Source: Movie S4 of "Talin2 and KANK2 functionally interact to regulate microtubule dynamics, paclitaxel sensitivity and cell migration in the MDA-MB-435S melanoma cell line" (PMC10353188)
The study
The authors use the human melanoma cell line MDA-MB-435S, which adheres mainly through integrin αVβ5, to ask which talin (1 or 2) and KANK (1 or 2) proteins link focal adhesions to microtubules. They knock down single proteins with siRNA and examine adhesions, the cytoskeleton, microtubule growth, paclitaxel sensitivity and migration.

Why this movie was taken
It is one of a set of live recordings used to measure microtubule growth velocity, alongside control and other knockdowns. The cells stably express EB3 fused to Dendra2 (green), which binds the growing tips of microtubules. This cell was transfected with talin1-specific siRNA; no paclitaxel is mentioned for this movie. Cells were on uncoated glass-bottom dishes and imaged 48 h after transfection by confocal microscopy (63× oil objective, 3.5× zoom). Single panel. The methods give one image every 13 s for 5 min; no clock is printed, and the file repeats frames (about 22 distinct). Scale bar 10 µm.

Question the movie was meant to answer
How fast do microtubule tips grow in cells treated with talin1 siRNA, compared with control siRNA?

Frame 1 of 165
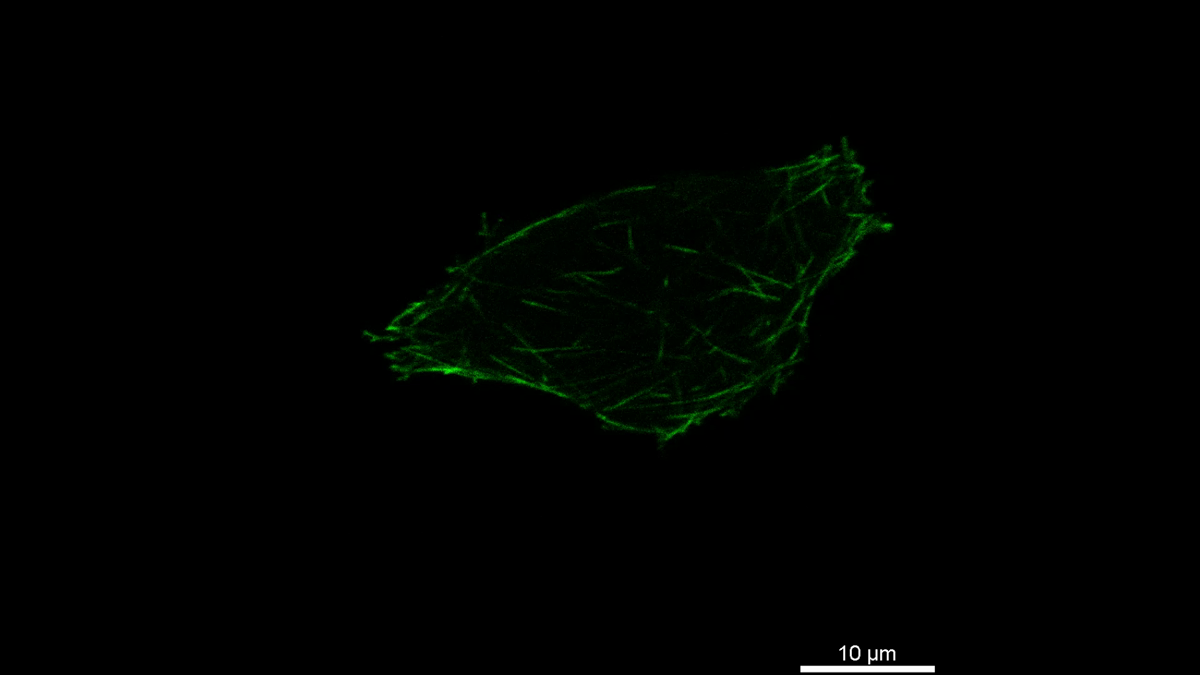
This melanoma cell keeps its microtubules in constant turnover: plus ends add GTP-tubulin and grow, then may pause or shrink. EB3 recognises the freshly assembled tip and leaves as the lattice matures, so EB3-Dendra2 normally forms a comet, and its displacement gives growth velocity. Near the membrane, growing tips can meet focal adhesions, where αVβ5 integrin binds talin. In other cells, talin recruits KANK, which connects to cortical complexes that capture and stabilise microtubules. The talin1 siRNA tests whether weakening that link changes tip growth, though knockdown itself cannot be seen here.

At the start the cell is still spread and elongated, about 40 µm long, with tapered, spiky ends and concave edges, so it probably retains adhesion and tension. EB3 marks scattered interior streaks of roughly 2–5 µm in varied orientations; some are brighter at one end, as expected of a growing tip with a decaying tail. Along the margins, much longer bundles run parallel to the edge. These exceed ordinary comets, so EB3 may also coat the lattice or several microtubules may overlap; their resemblance to actin bundles also warrants caution. One frame cannot give growth direction or speed.

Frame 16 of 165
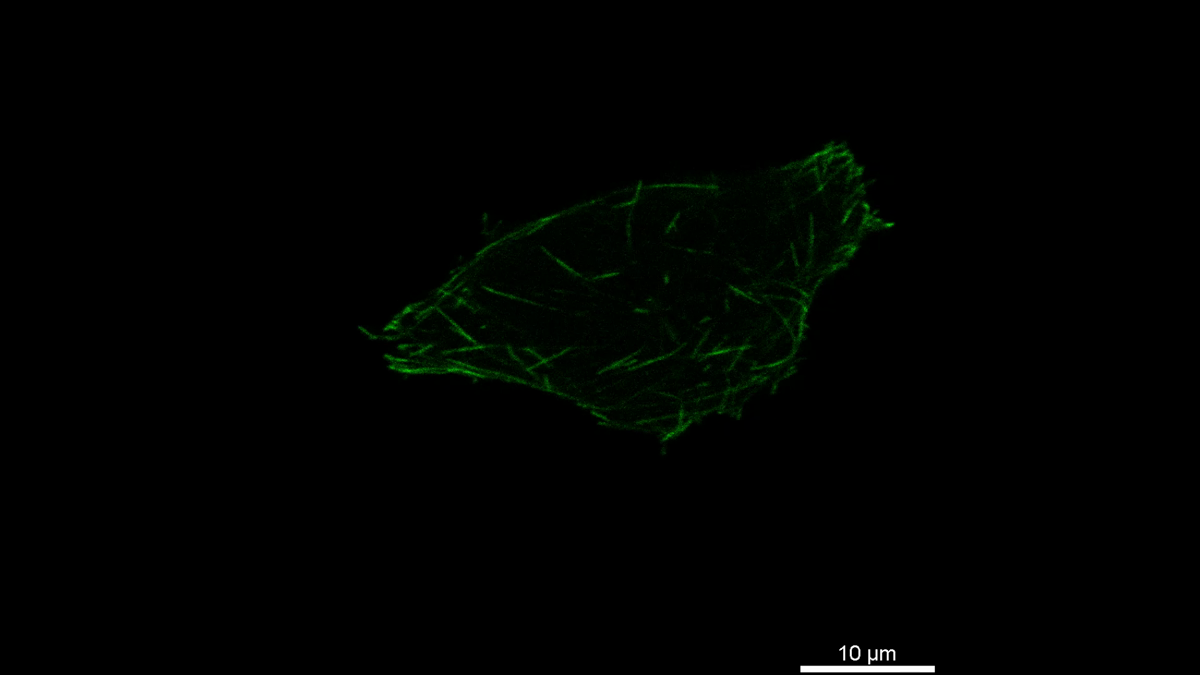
Microtubules are polymerising outward, probably from nearer the cell centre, toward the cortex. EB3 keeps marking their new ends, which can be followed over about 26 s by the stated interval. One tip runs along the convex margin and advances about 4–5 µm. An interior tip grows about 3 µm to reach that same margin, and another extends about 3 µm toward the tapered end. These rough tracks give 7–11 µm/min, within the usual range for growing microtubules, but one cell without its control says nothing yet about talin1.

The convex-margin streak is therefore better read as microtubules guided along the cortex than as an actin bundle, as I cautioned earlier. Old streaks fade as new ones appear, probably because EB3 leaves maturing lattice or stalled tips, or because tips leave the focal plane. The cell outline barely changes, so microtubules turn over within a still-anchored cell. Whether tips meet adhesions is unknown, since adhesions are unlabelled.

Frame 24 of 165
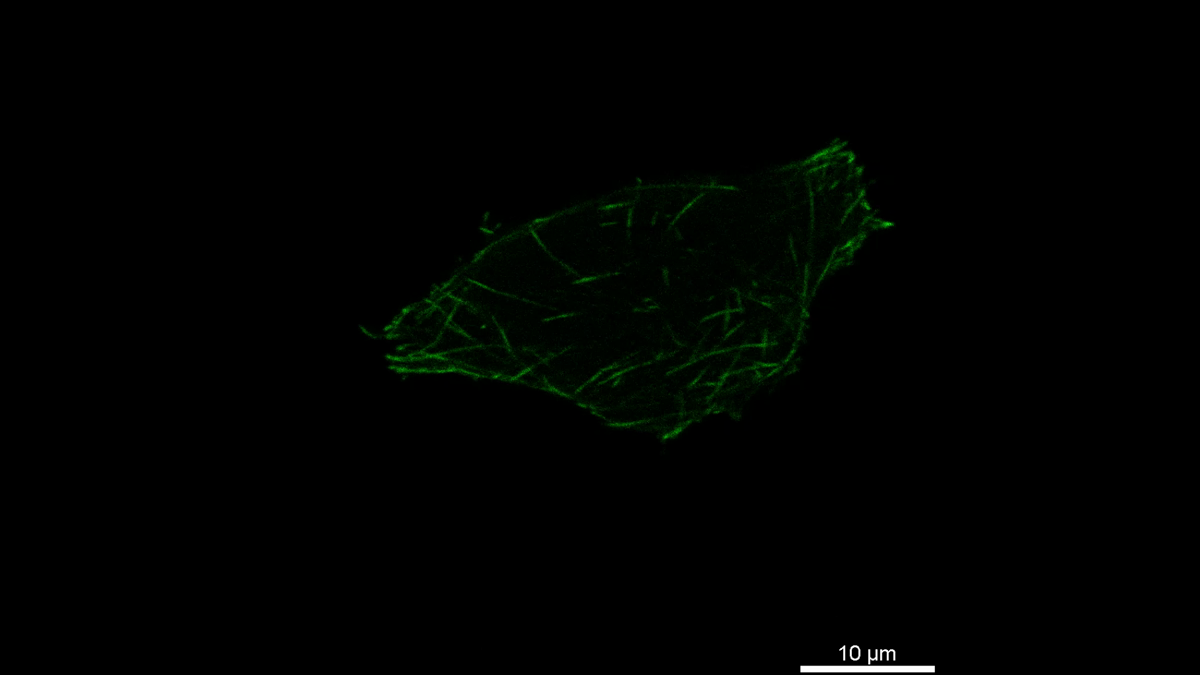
Plus ends keep polymerising outward on several sides of the cell, as expected if most microtubules radiate from nearer the centre. Over what is probably one 13 s step, one interior tip grows about 1.5 µm to the convex margin, and another beneath that margin extends about 2.4 µm toward it. Near the concave margin, a tip advances about 2 µm toward the edge. The tip gliding along the convex cortex gains only about 1.3 µm, less than its earlier average, perhaps because it is slowing or its end is poorly resolved. These tracks give roughly 6–11 µm/min, close to the earlier estimate.

Several EB3 streaks lengthen because the front advances while their rear stays labelled. This supports some EB3 remaining on older lattice, probably through high expression, so the leading end is the safer marker of growth. The outline holds still, so polymerisation reaching the edge is not visibly accompanied by protrusion.

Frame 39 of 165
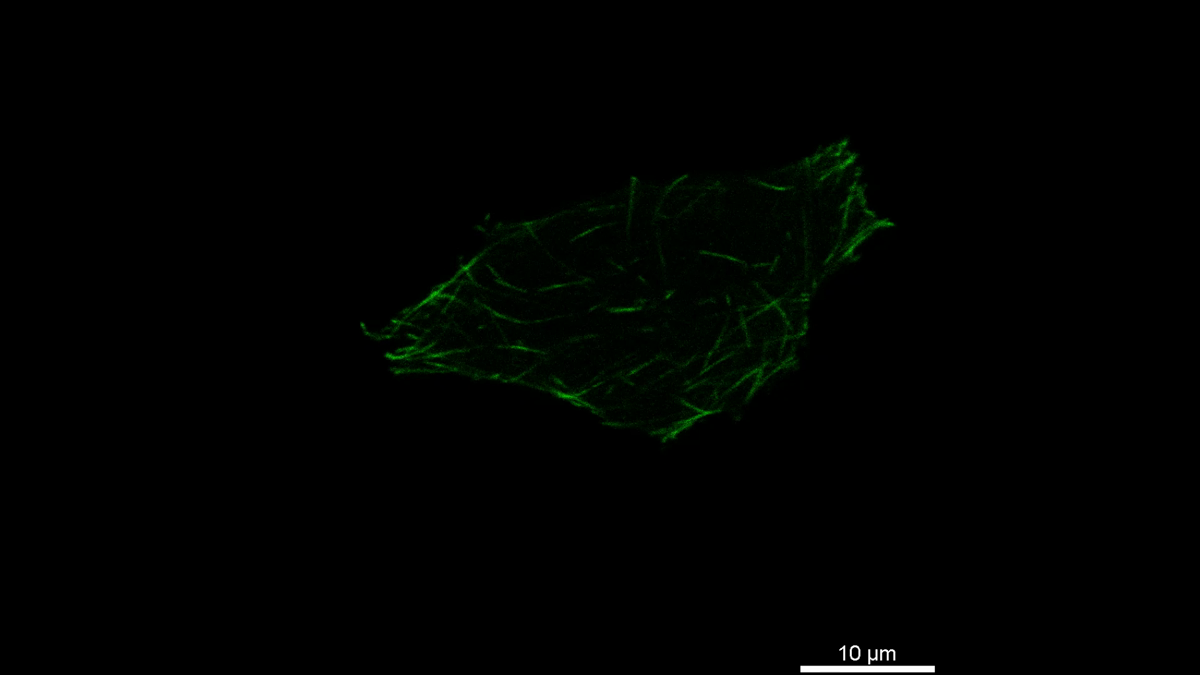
Plus ends keep growing toward the cortex, and tips that arrive there now behave differently. One interior tip near the tapered end advances about 3 then 2.8 µm per 13 s step, roughly 13 µm/min. Its microtubule curves as it nears the convex margin, while EB3 lingers along a track now nearly 8 µm long, so lattice retention looks real. Its neighbour, growing the same way, covers only about 0.9 µm and then 1.7 µm, so speed differs even between nearby tips.

At the convex margin, one tip reaches the edge and then holds for a step with EB3 still along its end, probably paused there. A second fades after arriving, perhaps through EB3 loss at a stalled tip, shrinkage or loss of focus, and a third bends as it arrives. Meanwhile the long EB3 bundle that lined this margin thins, losing about a fifth of its signal relative to the rest of the cell since the last note, so its microtubules are not being replaced with growing ends as fast as their EB3 goes. In other cells, KANK-linked cortical complexes hold microtubule tips near adhesions, but a mechanical barrier could also stop growth. The outline stays still, so arriving tips do not visibly push the edge outward.

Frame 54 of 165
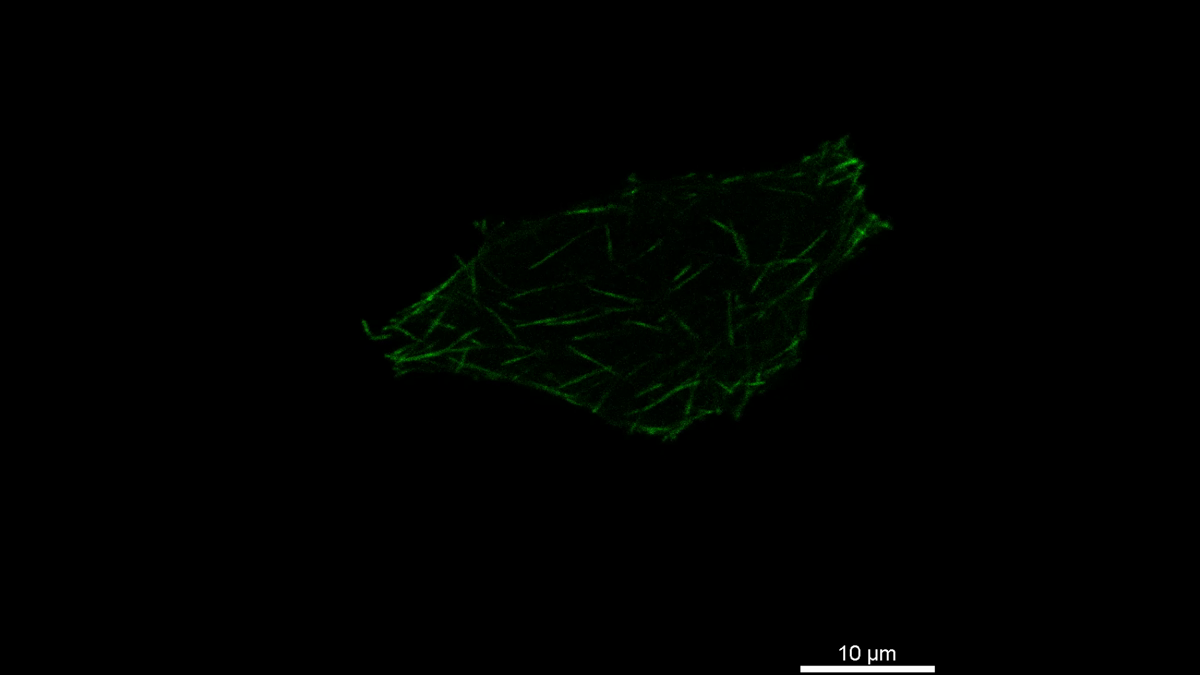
The microtubule array is being refilled from the cell middle while ends that reached the cortex stop growing. Several short EB3 streaks near the centre lengthen and diverge over about 26 s: one grows toward the convex margin (about 1.3, then 2.4 µm per step), another toward the opposite margin (about 1.9 µm in the last step), and a pair toward the left tapered end at roughly 2–3 µm per step. Most plus ends therefore point outward; a centrosome or Golgi probably seeds them, but neither is labelled. The pattern is not strictly radial, because one microtubule beneath the convex margin grows obliquely inward, about 1.6 then 2.2 µm per step, its tip moving from about 2 to nearly 3 µm from the edge.

At the convex margin, the tip that had paused loses nearly all its EB3, leaving only small spots, and its curved neighbour also fades. Their GTP-tubulin caps probably ran out, followed by a stable pause or shrinkage, which EB3 cannot distinguish. Any cortical hold is therefore not sustaining growth there. Speeds still vary, from about 4 to 14 µm/min, so a talin1 comparison needs many tracks.

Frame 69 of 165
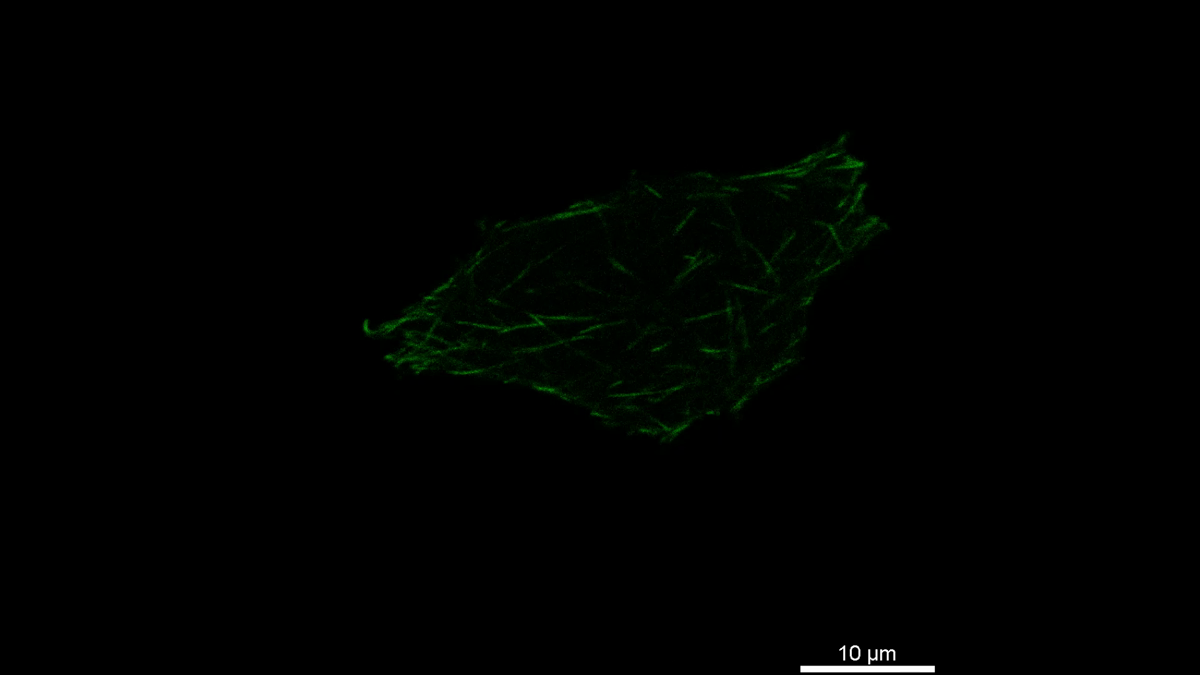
Growing microtubules that meet or follow the cortex keep polymerising along it, which helps explain the edge-parallel bundles in this cell. On the long edge joining the tapered end to the broader spiky end, one EB3-marked tip grows about 2 µm to the margin, bends and appears to run along it for about 1.7 µm, while EB3 fades from its approach path. Arrival therefore does not always stop growth. A second microtubule already lying on that edge extends toward the tapered end by about 1.9 then 3 µm per step, and EB3 along the left part of this margin, which had thinned, recovers by about half relative to the rest of the cell. Incidence angle and the stiff cortex probably guide the turn; a talin-KANK contact cannot be judged without labelled adhesions.

A short tip follows a path close to the turning one, gaining about 1 µm in the last step, so the interior keeps supplying ends. Three others head for the tapered end, covering about 1.3–2.3, then 2.3–2.8 µm. The obliquely inward microtubule adds almost 3 µm in the first step, then its EB3 fades. At the tapered tip a microtubule is bent into a hook, probably confined by the membrane. The outline remains steady.

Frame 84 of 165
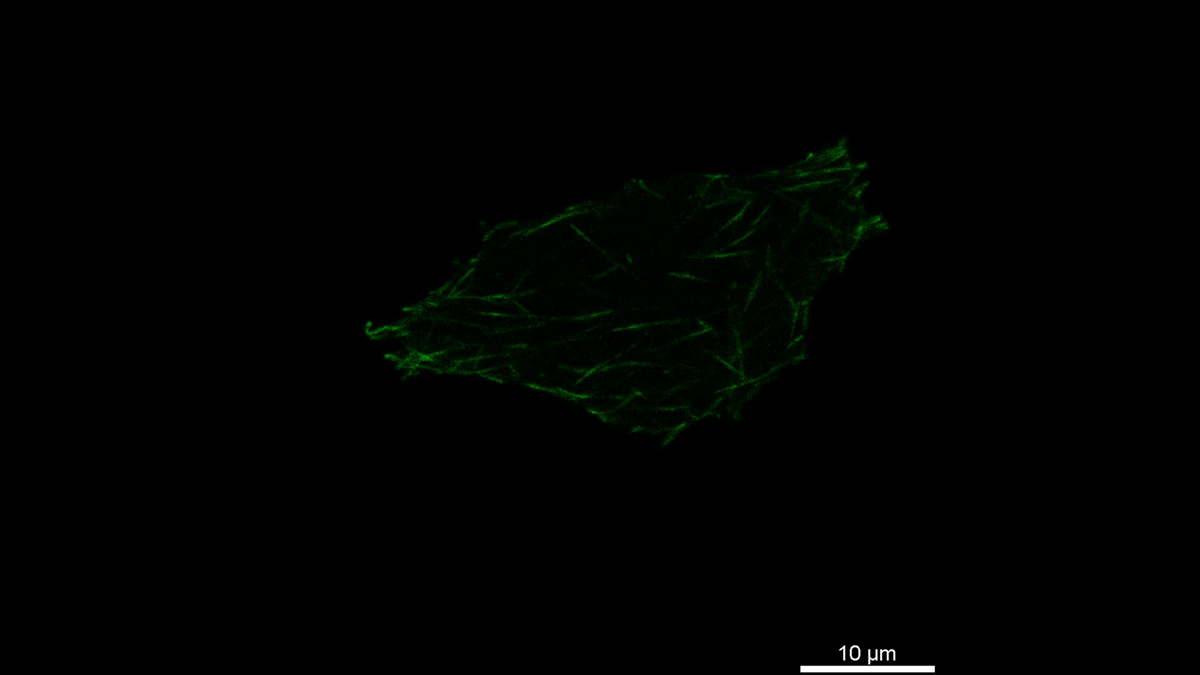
The cell keeps sending plus ends outward from its middle, and growth speed differs between neighbouring microtubules. One tip heading for the tapered end advances about 3 µm, then 2.4 µm per step, while another growing toward the long upper edge gains about 2.4 µm but then only 1.3 µm as it nears the cortex. The second microtubule's EB3 streak lengthens to about 5 µm with its rear almost fixed, again indicating slow EB3 loss from older lattice. A cluster near the centre separates into diverging streaks toward the spiky end, so outward growth still prevails.

Arrival at the cortex again has different outcomes. One tip reaches the upper edge and its EB3 streak largely fades, through a stall, shrinkage or loss of focus. Near the right concave margin, another grows about 2.8 µm to the edge; a separate EB3 streak already lies along that edge as it arrives, so what looks like a turn next is as easily overlap. On the long upper edge, EB3 enters an angular corner outside the line the marginal bundle first followed. Spots marked that corner from the start, so microtubules have probably filled cytoplasm already there. The hooked microtubule persists and the outline otherwise holds, so arriving tips are stopping without visible protrusion.

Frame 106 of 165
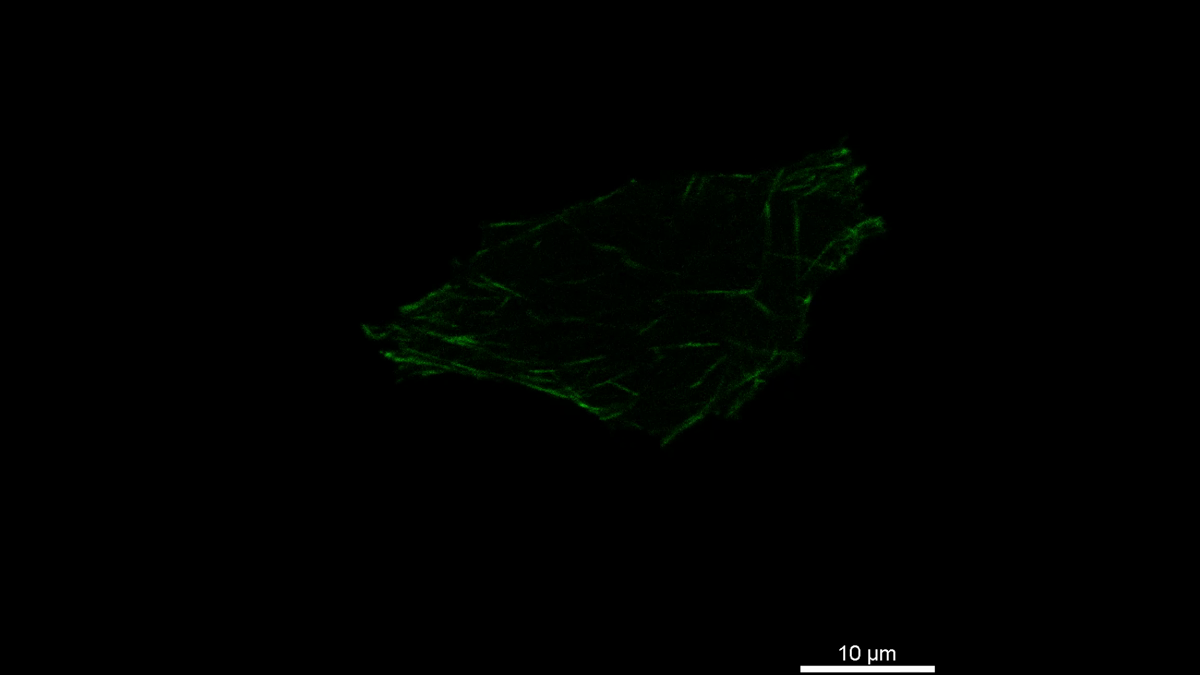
Microtubules keep growing toward the cortex, but some now run along the cell's flank, so the array is not purely radial. Near the right concave margin, one tip starts beside the edge and grows roughly parallel to it toward the spiky upper end, about 2.6 then 2.3 µm per step (11–12 µm/min). Another crosses to that margin at about 1.8 then 2.6 µm per step; its tip stays bright on arrival while EB3 fades from the lattice behind, so it shows no slowing as it nears the cortex. Near the bottom corner, EB3 marks a long, edge-following streak, consistent with cortical guidance.

Speeds remain mixed: in the last step one interior tip gains about 2.6 µm, while another appears to gain 3.7 µm, or 17 µm/min if it is the same microtubule. That tip meets another streak in a Y shape, more likely overlap than branching. The hook at the tapered end opens, probably as its microtubule relaxes or turns over, while the outline stays steady. Nothing here isolates a talin1 effect.

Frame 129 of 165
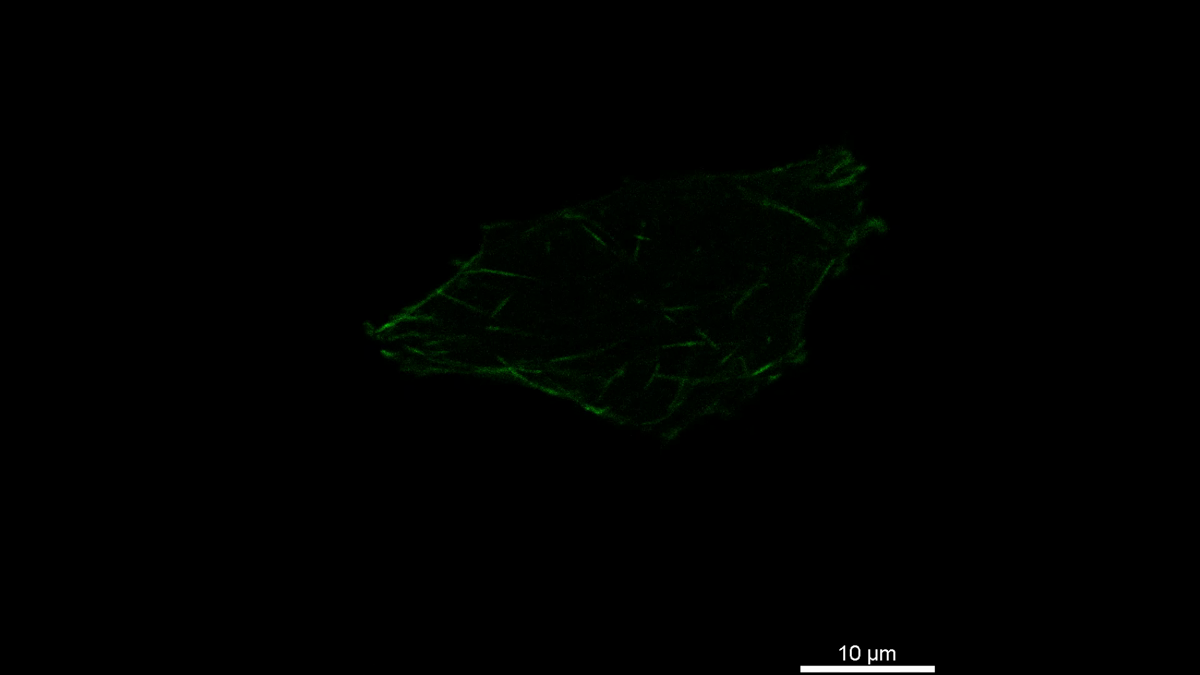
Near the tapered end, arriving microtubules are rebuilding the array along the concave upper margin. EB3 first marks a microtubule arching into the tip, then separate stretches along the edge that join into a nearly continuous line, probably several microtubules end to end or overlapping. One tip feeding this margin advances about 1.6 µm, then roughly 2–3 µm as it reaches the edge, with its EB3 tail still trailing behind. A neighbour probably gains nearly 3 µm, then only about 0.5 µm while still short of the edge, so growth can slow without visible cortical contact.

Elsewhere, the edge-following EB3 at the bottom corner fades while another microtubule grows about 2 µm toward that margin and curves as it nears it. Cortical tracks are therefore renewed by turnover. The Y shape also dissolves, supporting overlap rather than branching. The outline stays steady, and the unlabelled adhesions still leave talin1's part in this guidance unknown.

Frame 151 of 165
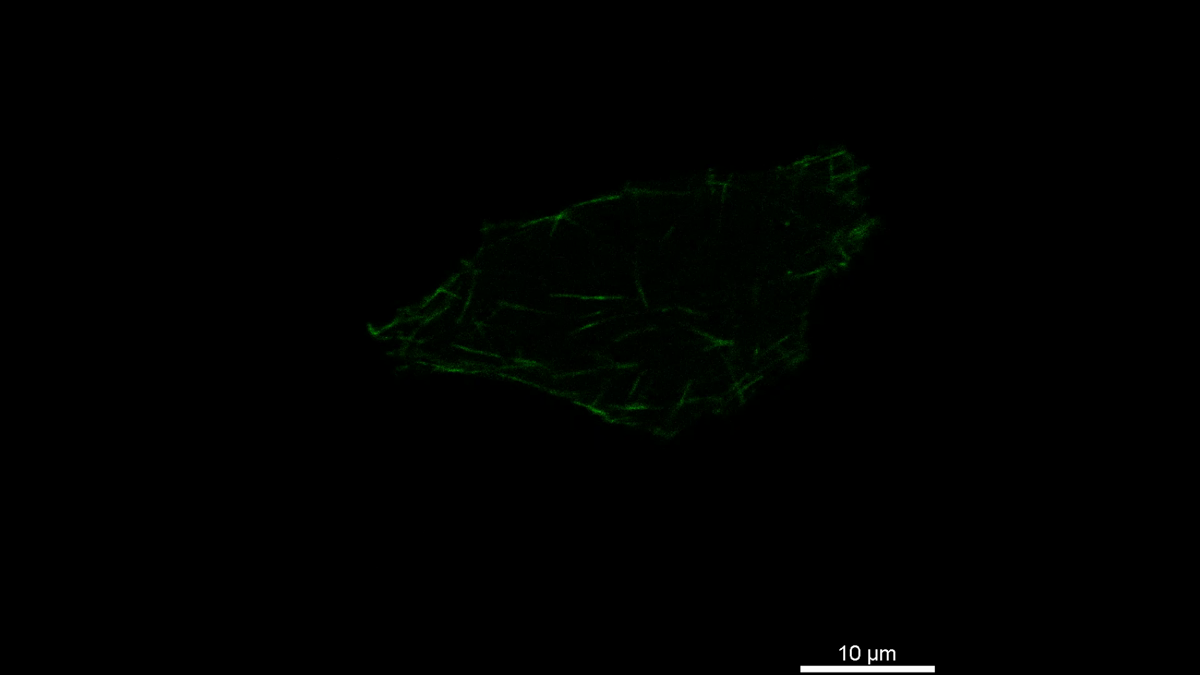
Microtubules reaching the long upper margin keep polymerising along it, so cortical guidance recurs here. One EB3-marked tip covers almost 3 µm in the step to the edge, then turns toward the tapered end and gains only about 0.7 and 1.4 µm, probably because the bend or cortical friction slows tubulin addition. A second, nearer the tapered end, also bends onto the edge. A third creeps to the same spot at 1 µm or less per step, slow before any visible contact, so the cortex cannot explain all slowing. EB3 along this margin rises by more than half relative to the rest of the cell over these two steps.

Two interior tips heading the same way add about 3 µm, then 2.1–2.2 µm, and a third about 1.6 µm in the last step (7–14 µm/min), within the earlier range. Two microtubules grow the other way. Near the tapered end, one EB3 streak lengthens about 2.4 µm away from the margin and across the cell; nearer mid-cell, another tip grows about 3 µm inward from beneath the upper margin. They may be rescued or locally seeded microtubules, or ones turned inward, so outward is only the prevailing polarity. Nearby crossing ends lose EB3, and the outline holds; none of this assigns a role to talin1.

